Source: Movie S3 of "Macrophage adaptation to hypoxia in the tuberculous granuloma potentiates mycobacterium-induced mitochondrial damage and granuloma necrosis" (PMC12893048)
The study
The authors use zebrafish infected with M. marinum as a model of tuberculosis, and ask how a bacterial virulence factor and the host's response to low oxygen affect infected macrophages and granulomas. The VHL protein normally targets the oxygen-regulated transcription factor subunit HIF-1α for degradation, so vhl mutants are used to alter this pathway without changing oxygen.

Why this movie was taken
It is part of the basic description of the vhl mutant line. Brightfield time-lapse, no fluorescent marker. Two panels, each with one whole larva, head to the left: top, labelled WT, a phenotypically wild-type sibling; bottom, labelled vhl-/-, a homozygous mutant (probably the nonsense allele sa40757 used in the main text; the caption does not name it). No infection is mentioned for these larvae. Age, frame interval and whether they were anaesthetised are not stated. The file has 30 frames and no clock. A scale bar is drawn in the top panel, but its length is not given.

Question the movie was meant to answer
Do the mutant and its sibling differ in body form or in movement during the recording, and if so, where and how?

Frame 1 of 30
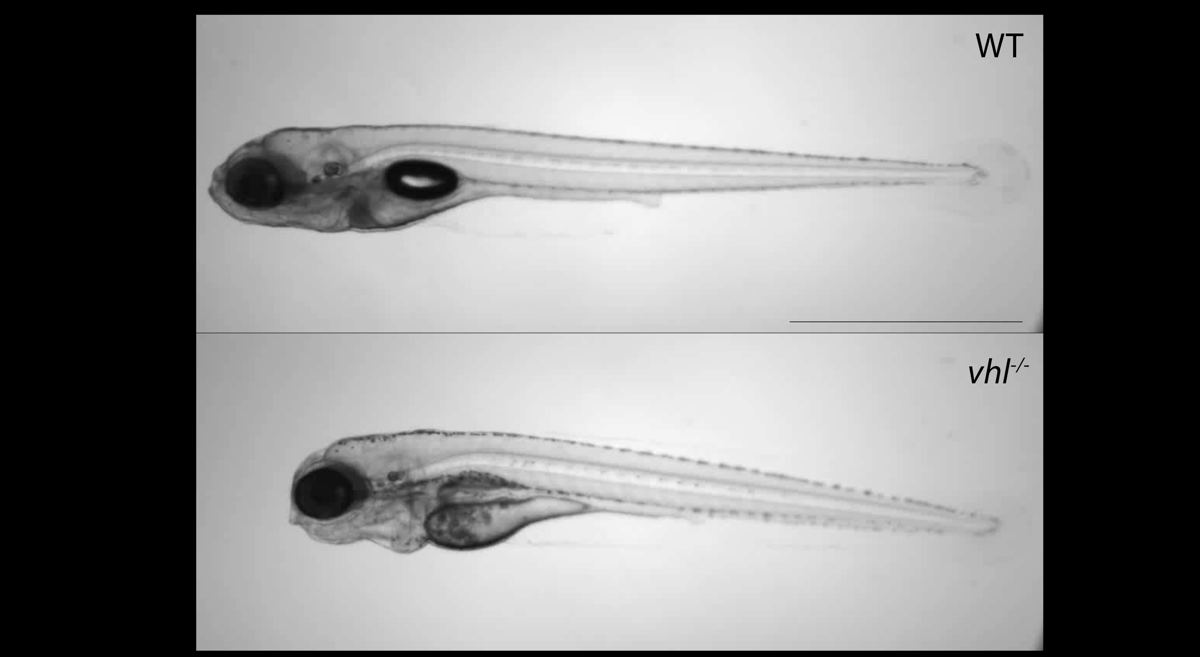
Two sibling larvae are compared to see what losing VHL does to the whole animal. VHL is part of a ubiquitin ligase that recognises HIF-α hydroxylated in the presence of oxygen and sends it for degradation; without it, cells should run their low-oxygen programme in normal oxygen. Published zebrafish vhl mutants make excess red cells, hyperventilate, use yolk slowly and grow less (PMC7138166), and develop an enlarged, weakly contracting heart (PMC5007981), so the heart, jaw and gill covers are the places to watch.

The wild-type sibling has inflated its swim bladder, whose gas refracts light into a dark-rimmed oval, and has used up most of its yolk, leaving a slim belly. That suggests roughly five days of age or older. The mutant is slightly shorter and has no inflated swim bladder; melanophores cap the place where it should lie. It still carries a large, mottled yolk with a tapering extension, so it has probably consumed yolk more slowly or is delayed. Its lower jaw barely reaches past the eye, whereas the sibling's projects clearly ahead, which also fits delayed growth of the face. The tissue around its heart bulges ventrally, consistent with pericardial oedema or an enlarged heart, which this view cannot separate. Yet its eye, ear, notochord and straight trunk have formed, so the body plan is intact. One frame cannot yet show heartbeat or breathing.

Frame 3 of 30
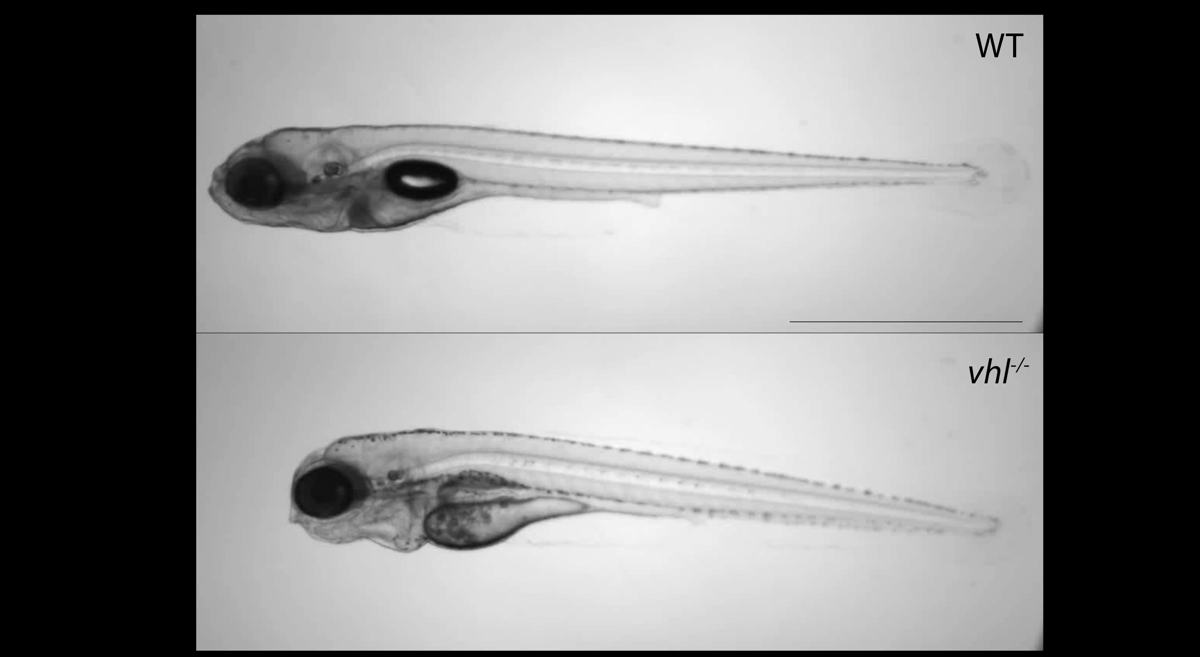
The mutant opens and shuts its mouth. Its lower jaw tip drops by almost a tenth of the eye's height at frame 2 while the eye stays nearly still, and is back up by frame 3, so jaw muscles are moving the jaw separately from the head. This could be one stroke of buccal pumping, which draws water in for the gills, or a lone gape. The head then rises by a tiny amount, the yolk by less, and the tail and trunk stay in place, so this is not a swimming stroke.

Inside the mutant's ventral bulge, an oval bounded behind by a dark arc changes from a bright upper and dark lower part to a more even pale body. A heart chamber changing volume would probably do this. The sibling's heart is beating too: the pale chamber just in front of its dark liver brightens and dims again, and the thin body wall beneath it shifts, while its jaw, eye and trunk stay still. The first difference in movement is therefore a mouth stroke in the mutant, not the presence of a heartbeat.

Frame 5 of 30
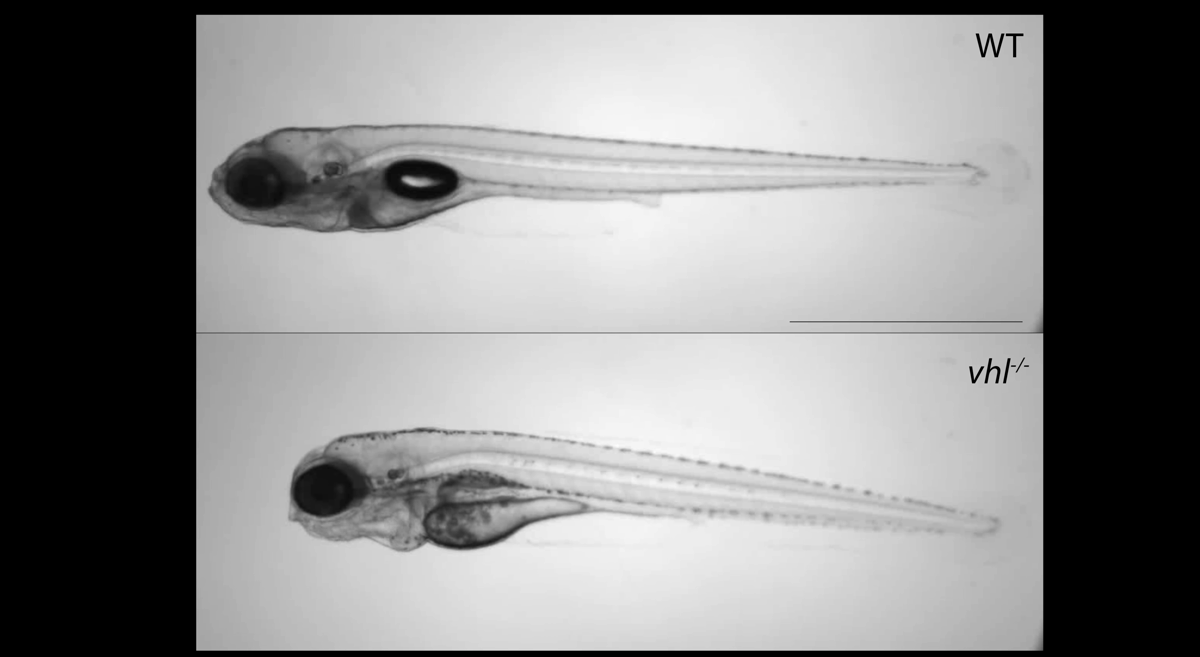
The mutant's head lifts slightly again as its heart region changes, while its mouth stays shut. The eye and ear rise mostly in the second half of the interval, the yolk follows by less and the tail stays in place. At the same step the even, pale oval in front of the yolk breaks into a bright upper patch and a darker lower one, the pattern seen at the start. Return of the same pattern favours a heart chamber filling and emptying over drift, and the timing suggests that this internal movement helps to push the head up.

The throat floor also draws up a little relative to the eye, so throat muscles may contribute. The lower jaw follows the head without a separate stroke, so the earlier mouth opening is not yet repeated, and frames this sparse relative to an unknown beat give no heart rate. The sibling's heart keeps changing in brightness and its jaw and head stay still; neither trunk bends to swim.

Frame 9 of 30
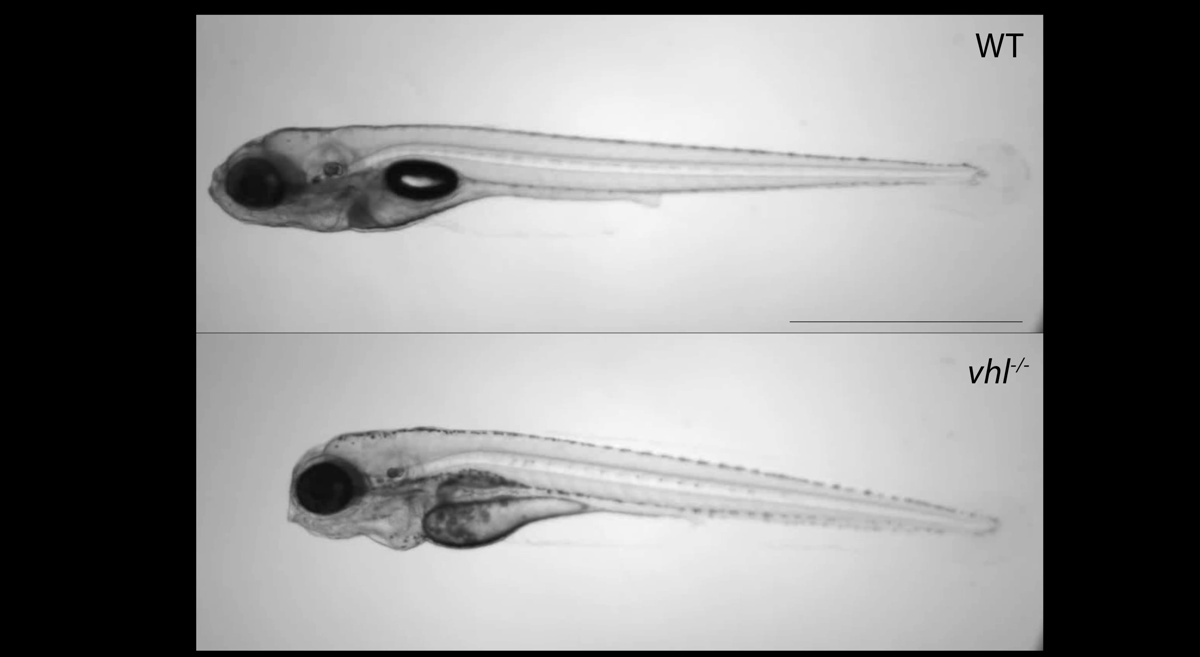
The mutant opens its mouth a second time at the end of this interval. The jaw is shut through frame 8, then its tip drops relative to the eye while the head itself rises, so the head's lift cannot explain the gape. The eye dips slightly at first, recovers and climbs most at the end. The edge of the far eye begins to show in front of the near one, so the head is also rolling a little; the yolk moves less, the tail keeps its place and the trunk makes no swimming bend.

The heart region behaves differently. It holds its bright-above, dark-below pattern for one more frame, then returns to an even pale oval and stays so while the mouth opens. Heart and jaw are therefore probably moving on separate rhythms, which makes buccal pumping a better account of the jaw than a tug from the heart. Two openings several frames apart give no breathing rate. The sibling's heart chamber keeps brightening and dimming, but its jaw and head stay still.

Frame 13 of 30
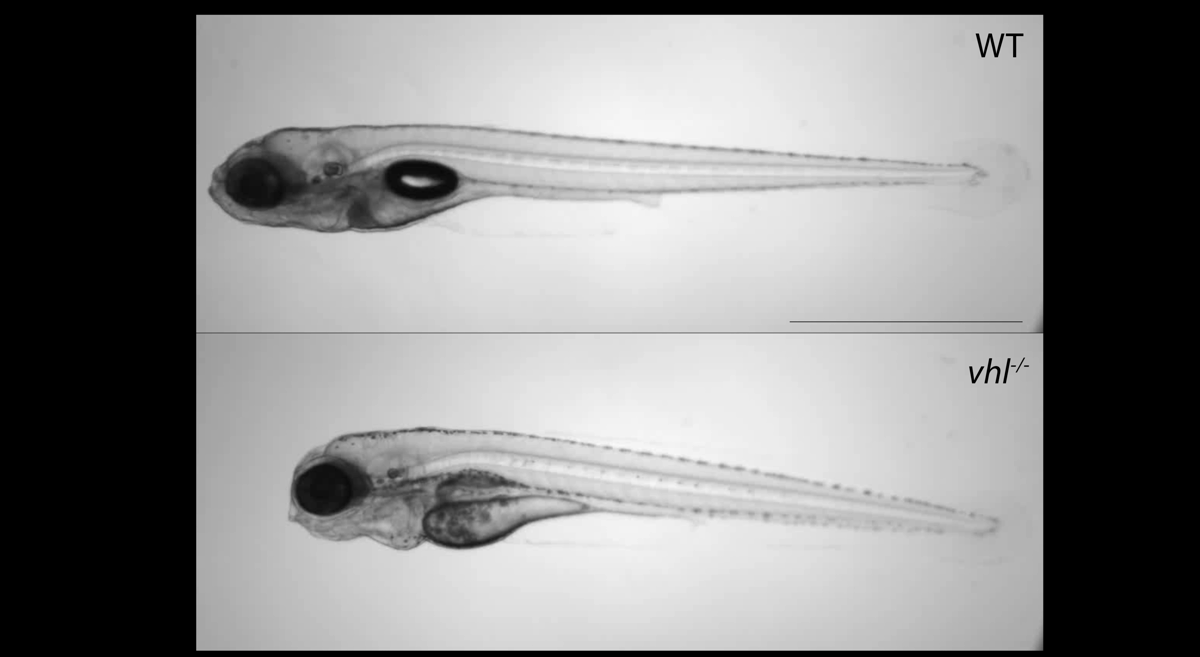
The mutant completes a mouth stroke and starts another. Its jaw stays lowered for a further frame, is shut at frames 11 and 12 as the throat floor draws up, then opens partway again at 13. Closing the mouth with the floor raised is how buccal pumping pushes water over the gills, so this order strengthens the case for breathing movement, although water flow itself is not visible. The eye settles by only a small amount, so the jaw is not simply riding on the head.

The heart keeps its own cycle: the oval splits into a bright upper and dark lower patch at frame 10 and is even and pale again afterwards, with the yolk's front edge and trunk almost fixed. The outer edge of the ventral bulge keeps roughly the same contour as its interior changes. The swelling is therefore probably a lasting distension, from pericardial fluid or an enlarged heart, rather than one phase of a beat. The sibling's heart beats without visible jaw or head movement, and neither trunk bends to swim.

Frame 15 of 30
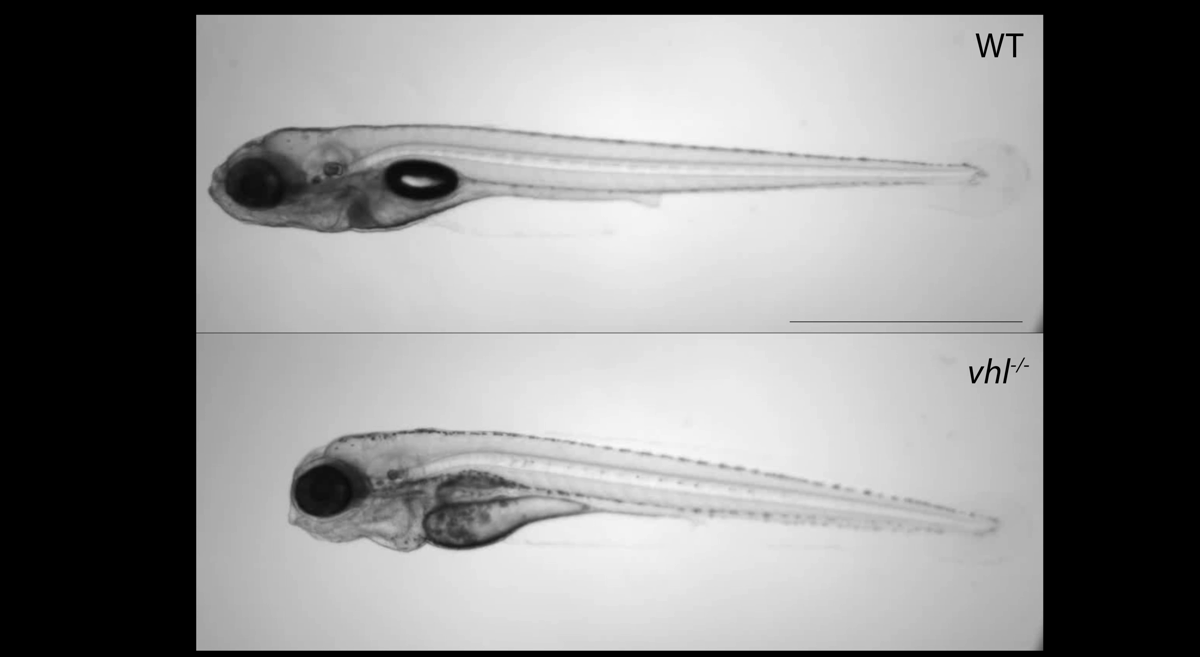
The mutant's head rises and then dips, and its heart region changes with it. The eye, ear and ventral bulge lift at frame 14, when the oval in front of the yolk again shows its bright upper and dark lower parts, and drop together at 15, when the oval is once more even and pale. The yolk moves less and the tail not at all, so the head is rocking on a still trunk. The match suggests that the heart, swelling and emptying beneath the throat, helps to move the head. The reversal also argues against a slow, one-way shift in posture.

The mouth adds its own movement: partly open through frame 14, it opens further at 15, with the tip dropping more than the eye. Buccal pumping probably explains the jaw, but the interval holds only part of a stroke and gives no rate. The sibling's heart chamber continues to change, its jaw and head stay still, and neither trunk bends to swim.

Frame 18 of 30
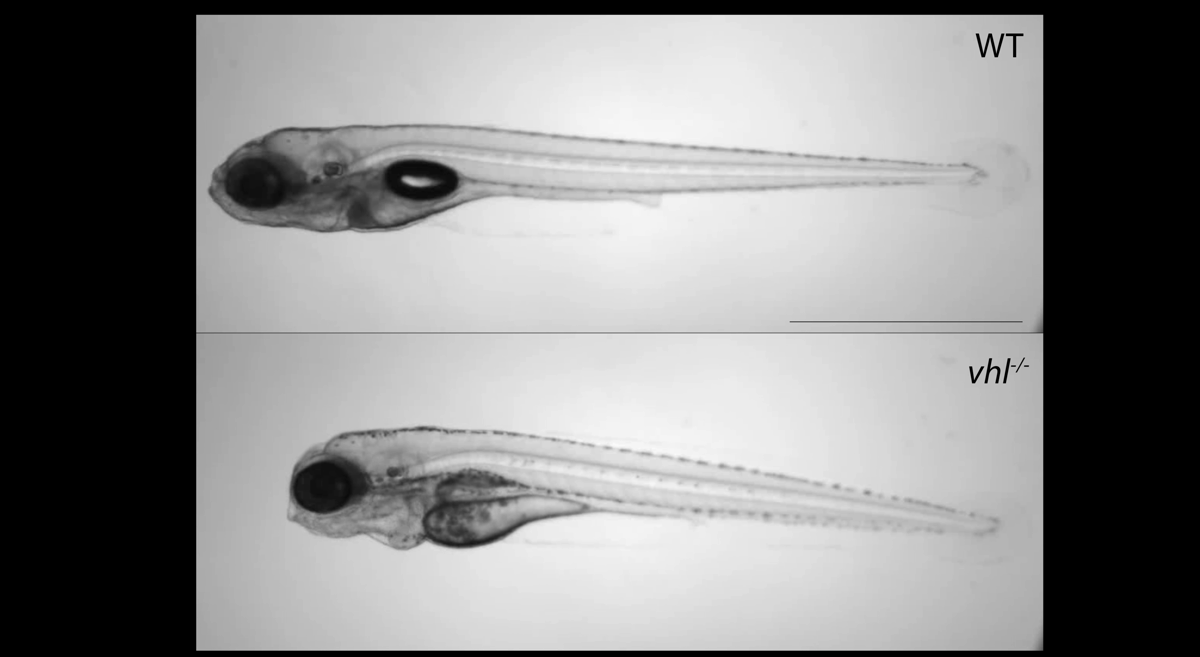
The mutant shuts its mouth and reopens it. The jaw closes at frame 16 as the throat floor draws up strongly, then drops again at 17 and stays lowered at 18. Open, shut with the floor raised, and open again is the order expected of buccal pumping, and it repeats the sequence seen earlier; reopening one frame after closing means that still faster strokes could be missed.

The head moves on a different schedule: it lifts slightly, sinks a little at 17, then makes its largest single-frame rise at 18, with the yolk following by less and the tail fixed. At that last step the heart's even pale oval breaks into a fainter upper and darker lower part, as at earlier lifts. The heart is therefore a likely source of the head's rise, and the jaw strokes a separate muscular rhythm; throat muscles may add to both. The bulge keeps its outline apart from moving with the head. The sibling's heart beats without visible jaw or head movement, and neither trunk bends to swim.

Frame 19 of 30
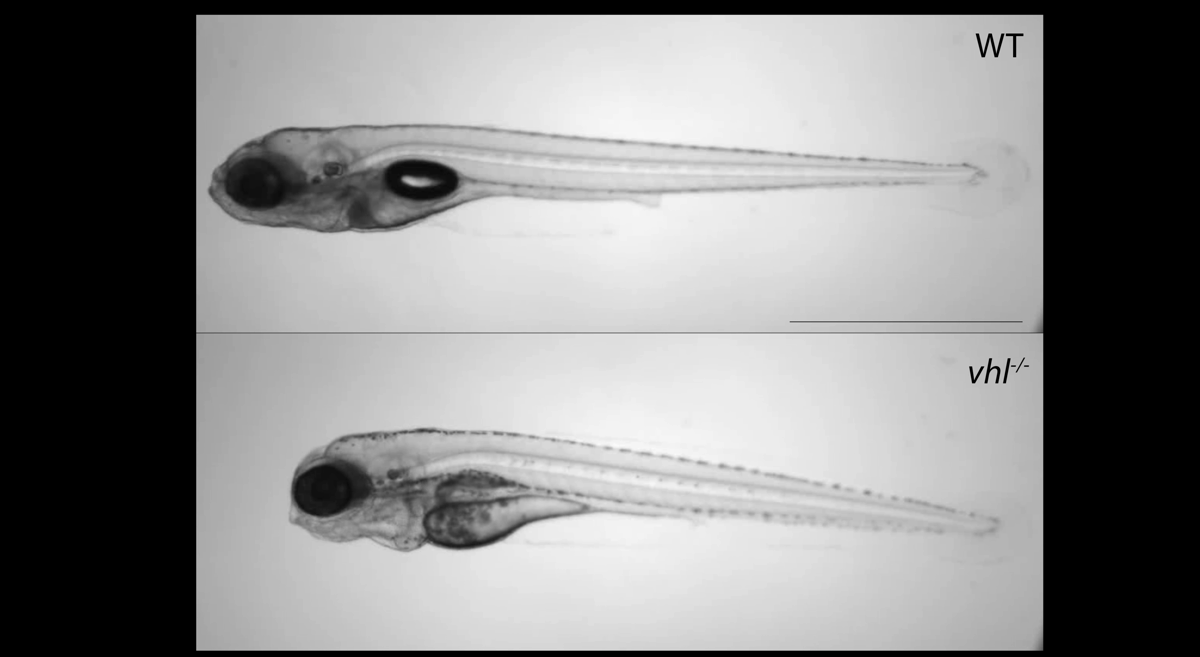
The mutant's head drops back within a single frame, undoing its large last lift as quickly as it arose. Its eye, ear and jaw tip sink together and shift very slightly tailward, while the yolk moves less and the tail stays fixed. Passive settling is a poor explanation for so quick a reversal. As the head falls, the heart's oval in front of the yolk returns from its broken pattern to an even, pale one. The head has dipped with this refilled appearance before, which supports a heart chamber changing volume as part of the cause.

The mouth stays open, with the jaw only slightly less lowered than before, so no new jaw stroke accompanies this dip. Head rocking and mouth opening can thus occur apart. The frames are too sparse to time either. The sibling's heart chamber dims while its head and jaw stay still, and neither trunk bends to swim.

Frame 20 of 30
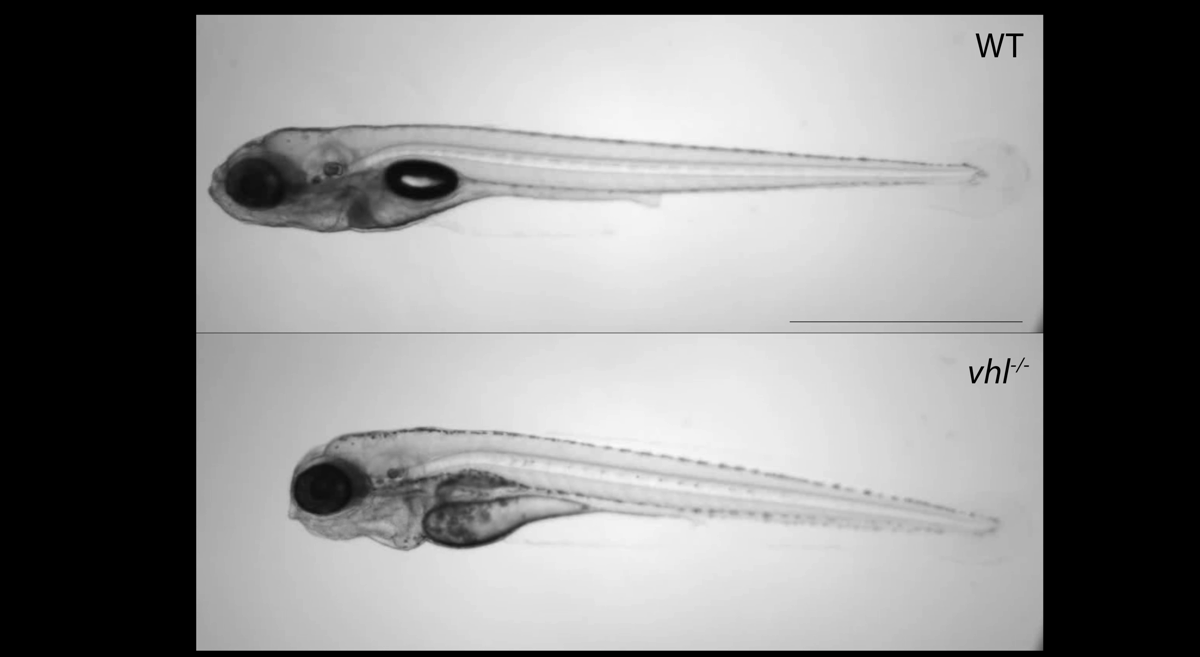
The mutant shuts its mouth as its head partly rebounds. The jaw tip rises nearly twice as far as the eye, ending the open posture of the previous frames, and the throat floor draws up so that the notch ahead of the heart bulge becomes shallower. Muscles raising the jaw and compressing the mouth cavity would do this, as in the phase of buccal pumping that pushes water over the gills. The yolk's front edge lifts a little, the tail stays fixed and the trunk muscles make no swimming bend.

The oval heart region stays even and pale rather than breaking into its two-part pattern, so this lift is better explained by the mouth and throat than by the heart. Both sources may therefore move the head at different steps. Reversals one frame apart mean the recording may undersample a faster rhythm, and no rate can be given. The sibling's heart chamber brightens again, with no jaw or head movement.

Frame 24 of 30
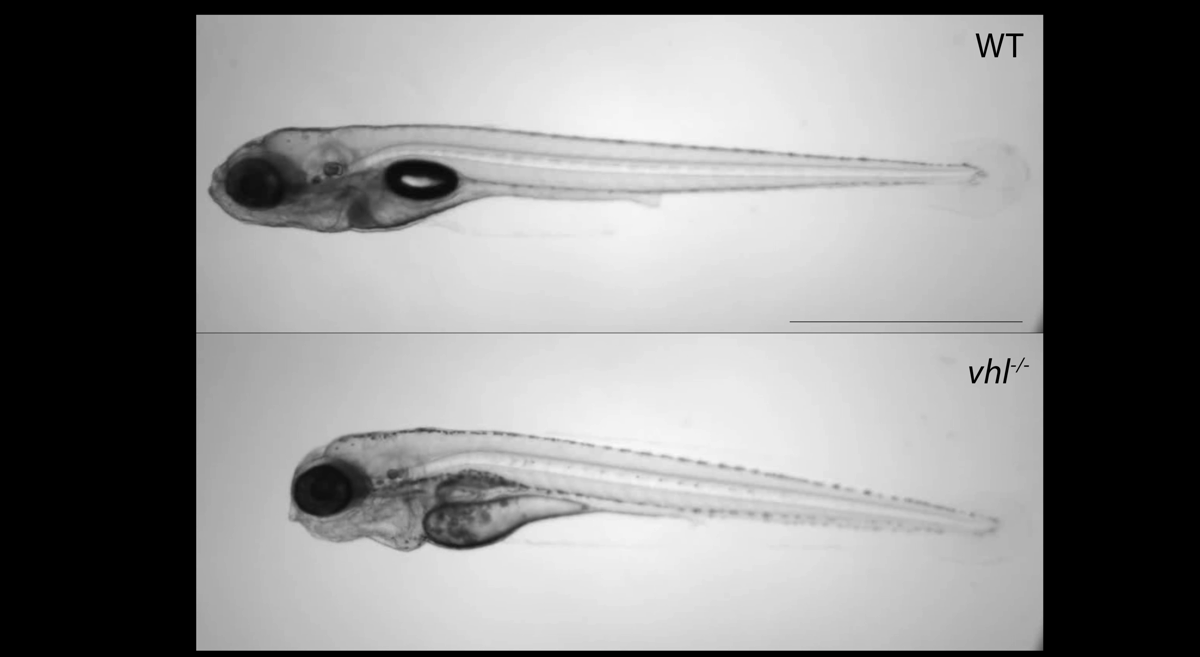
The mutant makes a brief mouth stroke while its head is almost still. The jaw is shut until frame 22, its tip drops at 23 with the eye unmoved, and it is shut again at 24. This is the clearest separation yet of jaw from head: neither rocking nor a heartbeat lifting the whole head would open the mouth alone. Repeated opening and closing makes buccal pumping likelier than a lone gape.

The head dips slightly at 21, recovers for about two frames and dips again at 24, with the yolk moving less and the tail still. The heart's oval shows its bright upper and darker lower parts during the recovery and is even and pale at both dips, so head height again tends to follow the heart. That two-part pattern has returned about every four frames through the recording so far, a regularity that fits a heartbeat sampled too sparsely to give its true rate. The sibling's heart also beats, without visible jaw or head movement, and neither trunk bends to swim.

